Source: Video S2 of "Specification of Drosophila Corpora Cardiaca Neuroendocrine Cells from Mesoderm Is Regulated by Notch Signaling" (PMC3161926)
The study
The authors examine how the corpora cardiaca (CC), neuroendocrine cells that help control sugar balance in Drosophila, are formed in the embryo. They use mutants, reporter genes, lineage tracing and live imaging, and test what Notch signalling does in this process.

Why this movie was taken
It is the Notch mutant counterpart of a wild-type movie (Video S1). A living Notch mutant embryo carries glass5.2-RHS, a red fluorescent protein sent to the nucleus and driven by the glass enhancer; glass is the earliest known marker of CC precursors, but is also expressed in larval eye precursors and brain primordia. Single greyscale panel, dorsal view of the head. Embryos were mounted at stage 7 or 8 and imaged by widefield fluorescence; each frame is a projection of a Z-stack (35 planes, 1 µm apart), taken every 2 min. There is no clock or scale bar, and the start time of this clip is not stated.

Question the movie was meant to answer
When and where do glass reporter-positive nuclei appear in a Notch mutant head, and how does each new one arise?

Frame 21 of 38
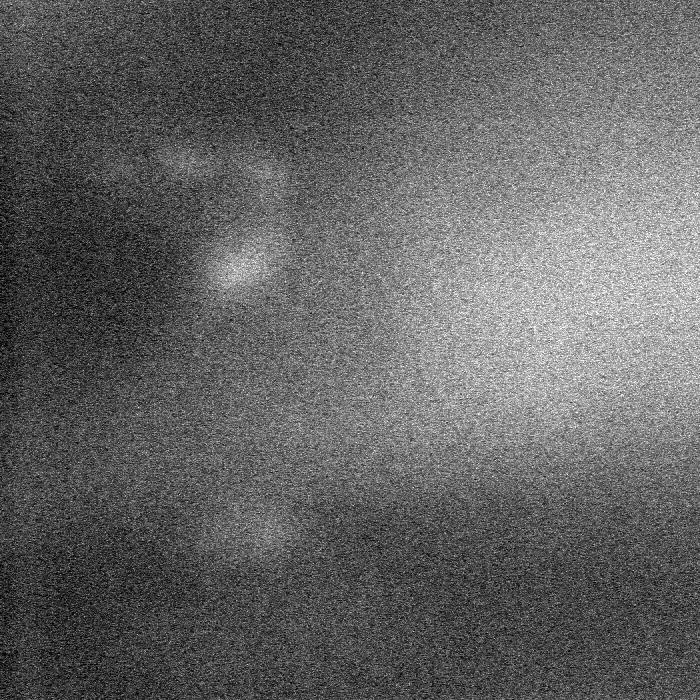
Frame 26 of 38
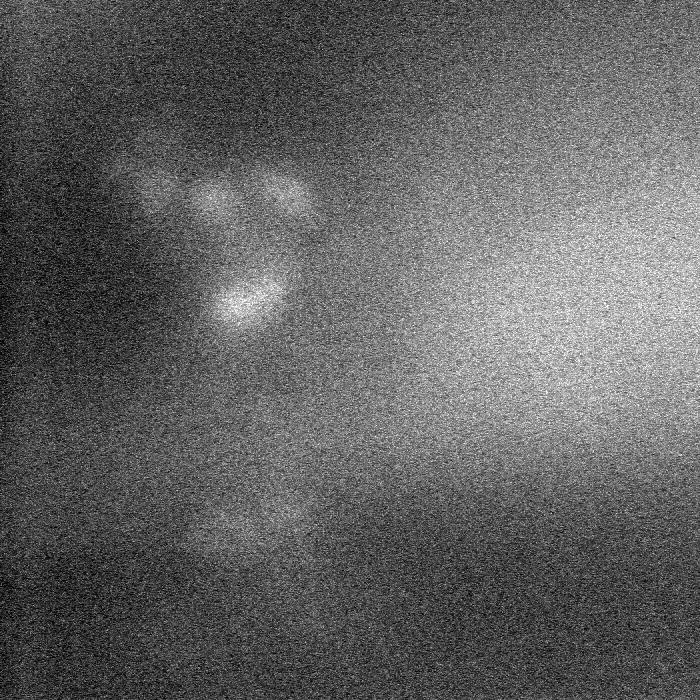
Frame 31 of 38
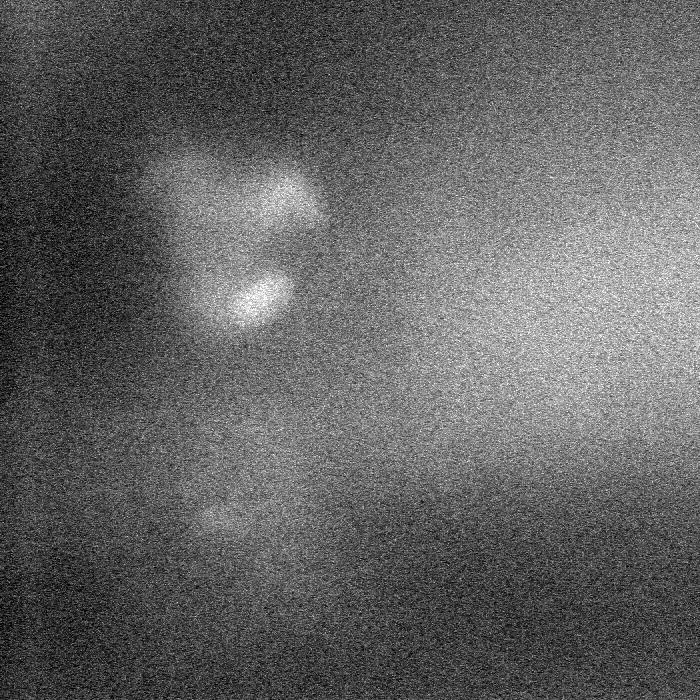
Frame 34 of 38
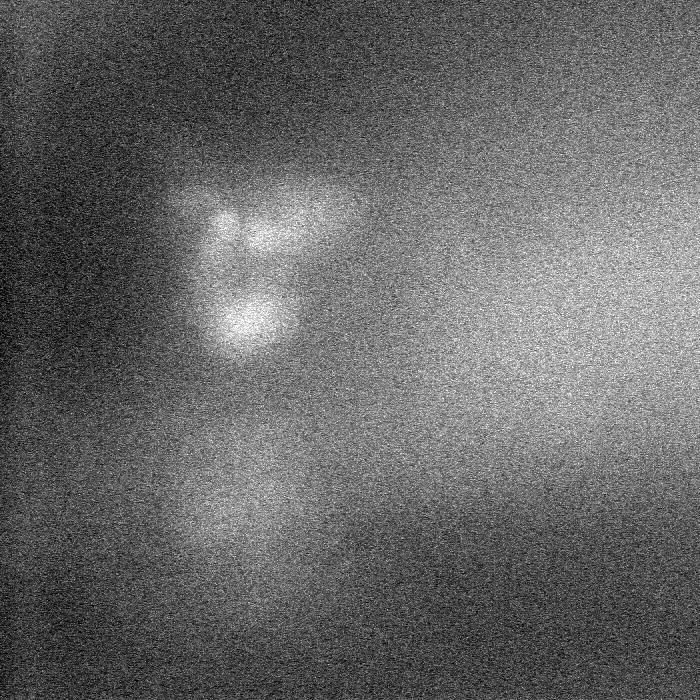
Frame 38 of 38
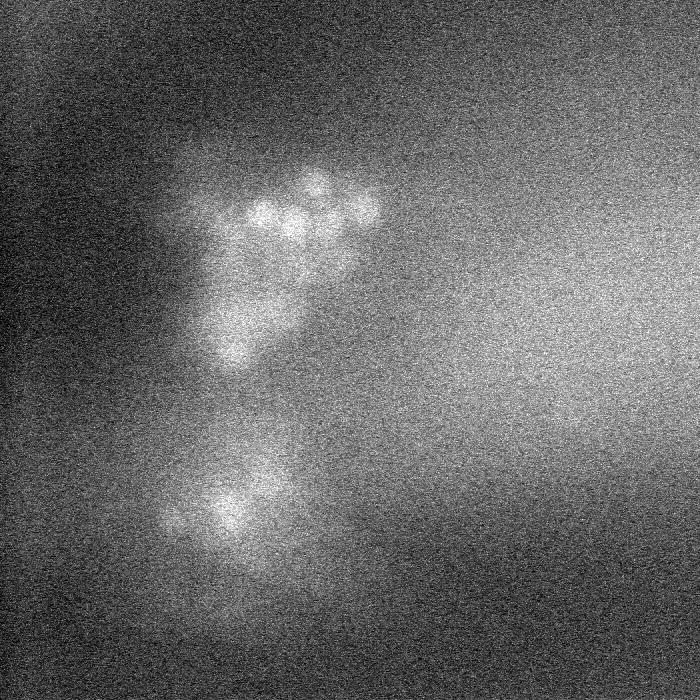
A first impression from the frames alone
Row nuclei dissolve into haze in sequence and smaller nuclei re-form at the same sites about 10 minutes later. Seen: at frame 27 the outer and middle row members are discrete, and at frame 28 they are haze. The yolk-side member stays compact until about frame 32 and is diffuse by frame 33. Small round signals appear near the middle member's site from frames 33-34 and near the yolk-side site by frame 38. Established: a nuclear-targeted protein spreads through the cell when the envelope breaks down in mitosis and is re-imported afterwards, and the embryonic head divides in local mitotic domains. Inference: a mitotic wave crosses the row, so cells that already express glass still multiply in the Notch mutant. Similar lags at two sites argue against one random refocusing event, but cells changing depth, or new cells brightening within the haze, could look similar.

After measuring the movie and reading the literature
Mutant gland precursors blur, then return smaller
In one fly embryo lacking Notch, four glowing hormone-gland precursor nuclei blur in two steps about ten minutes apart and smaller nuclei appear at three of the four places about ten minutes later, most likely because the cells divide, as the paper already reports, although the normal embryo does not show the same blur when its nucleus splits.

The deciding tests could not be run: there are no raw z-stacks, envelope marker or phospho-H3. The available control, the wild-type movie with the same reporter, speaks against the simplest form of the reading: 0 of 1 splitting nuclei passes through haze, and one product later blurs for at least 14 min without returning.

The corpora cardiaca come from a few head cells that switch on glass; Notch mutants have more of them. The first reader saw nuclei dissolve and smaller ones re-form. In the pixels that is right for one cluster in one embryo. All four compact nuclei tracked at frame 27 blur. The outer and middle ones lose about half their contrast at frame 28; the yolk-side one and a bright one below the row do so at frame 33. The blur needed at these steps is the largest of 12-13 steps at each place. Signal is kept. About 10 min after each step, smaller compact nuclei stand at three of the four places; the outer site has no clear successor. Compact peaks go from 6 to 3 to 13, none in empty field. Yolk texture and position are steady, so it is not a refocus of the whole field.

Not everything fits. The yolk-side member also changes partly at frame 28, with extra light. The row still scores some blur at frame 33. The far-side cluster becomes a haze wider than a cell, as defocus would give. A small sharpening of both clusters at frame 38 inflates the last count.

Mitosis remains the best explanation, at about 60% (inference). In earlier embryonic divisions the envelope opens about 7.5 min before cytokinesis, which suits a 10 min haze, and the paper reports that these precursors start dividing at 60 min and double by 80 min, with 18 small nuclei in a fixed late cluster. Depth change and newly brightening cells probably contribute. 'Wave' claims more than two steps among four nuclei can carry.

I withdraw one point from my first version. I had said that younger row cells blur first. Signal at the middle site is present from frame 1, as early as the bright nucleus, so the paper's statement that older precursors divide first is not contradicted. What is left as new is a description of the two-step haze; that glass-positive cells divide in the mutant is already in the paper.

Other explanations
1. Cells change depth or roll over each other, and out-of-focus light makes the haze: about 27%. For: signal would also be kept in a summed widefield projection; the far-side cluster becomes a haze 150-200 px wide, larger than a cell, and compacts only at frames 37-38; the wild-type nucleus that blurs without return. Against: 2 of 4 nuclei blur while the bright one beside them does not (6 px or less through frame 32), and returning nuclei are smaller.
2. New glass-positive cells brighten and bury the old nuclei: about 10% as sole cause, probably a contributor. For: signal rises throughout in both clusters; the yolk-side step at 28 needs scale 1.41; the paper reports late new precursors. Against: outer and middle peak contrast halves in one frame without a jump in signal.
3. Whole-field refocus, drift or splice: under 3%. Yolk texture flat, yolk shift at most 0.3 px. Both clusters sharpen slightly at frame 38, so focus may add to the last count.
4. Cell death: under 3%; signal rises and round nuclei return.

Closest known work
Nearest: PMC3161926 (source, opened). Same movie; reports division of Notch-mutant precursors from 60 min and doubling by 80 min. Left as new: only the description of a two-step haze and re-formation in one cluster, cause untested.
PMC11165716 (opened): cycle-14 divisions, envelope breakdown 7.5 min before cytokinesis, divisions locally grouped. Same expected timing; different tissue, cycle and marker.
PMC11379398 (opened): GFP-BAF disperses on mitotic entry and returns at telophase in cultured Drosophila cells. Same principle; different protein, not an embryo.
PMC9262390 (search summary only): mitotic domains in the early embryo; not corpora cardiaca.
Searches on corpora cardiaca precursors gave no other live study.

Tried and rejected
My earlier claim that younger row cells blur before older ones, against the paper's 'older precursors' first, is withdrawn: a first-detection test shows signal at the middle site (about y 110-135, x 129-154) from frame 1 (7.5-8, empty-field maxima 4-8), as early as the bright nucleus (6.6 at frame 2, 8.4 at frame 6). The paper's statement is not contradicted.
Splice, refocus and drift at frame 28 rejected. A weak-threshold peak count gave 26-40 false peaks and was dropped (printed). Two-Gaussian fits to the wild-type pair hit their bounds and were replaced by line profiles and band-pass peaks. Many fits to crowded frame-38 nuclei failed. Conserved signal cannot separate dispersal from defocus.

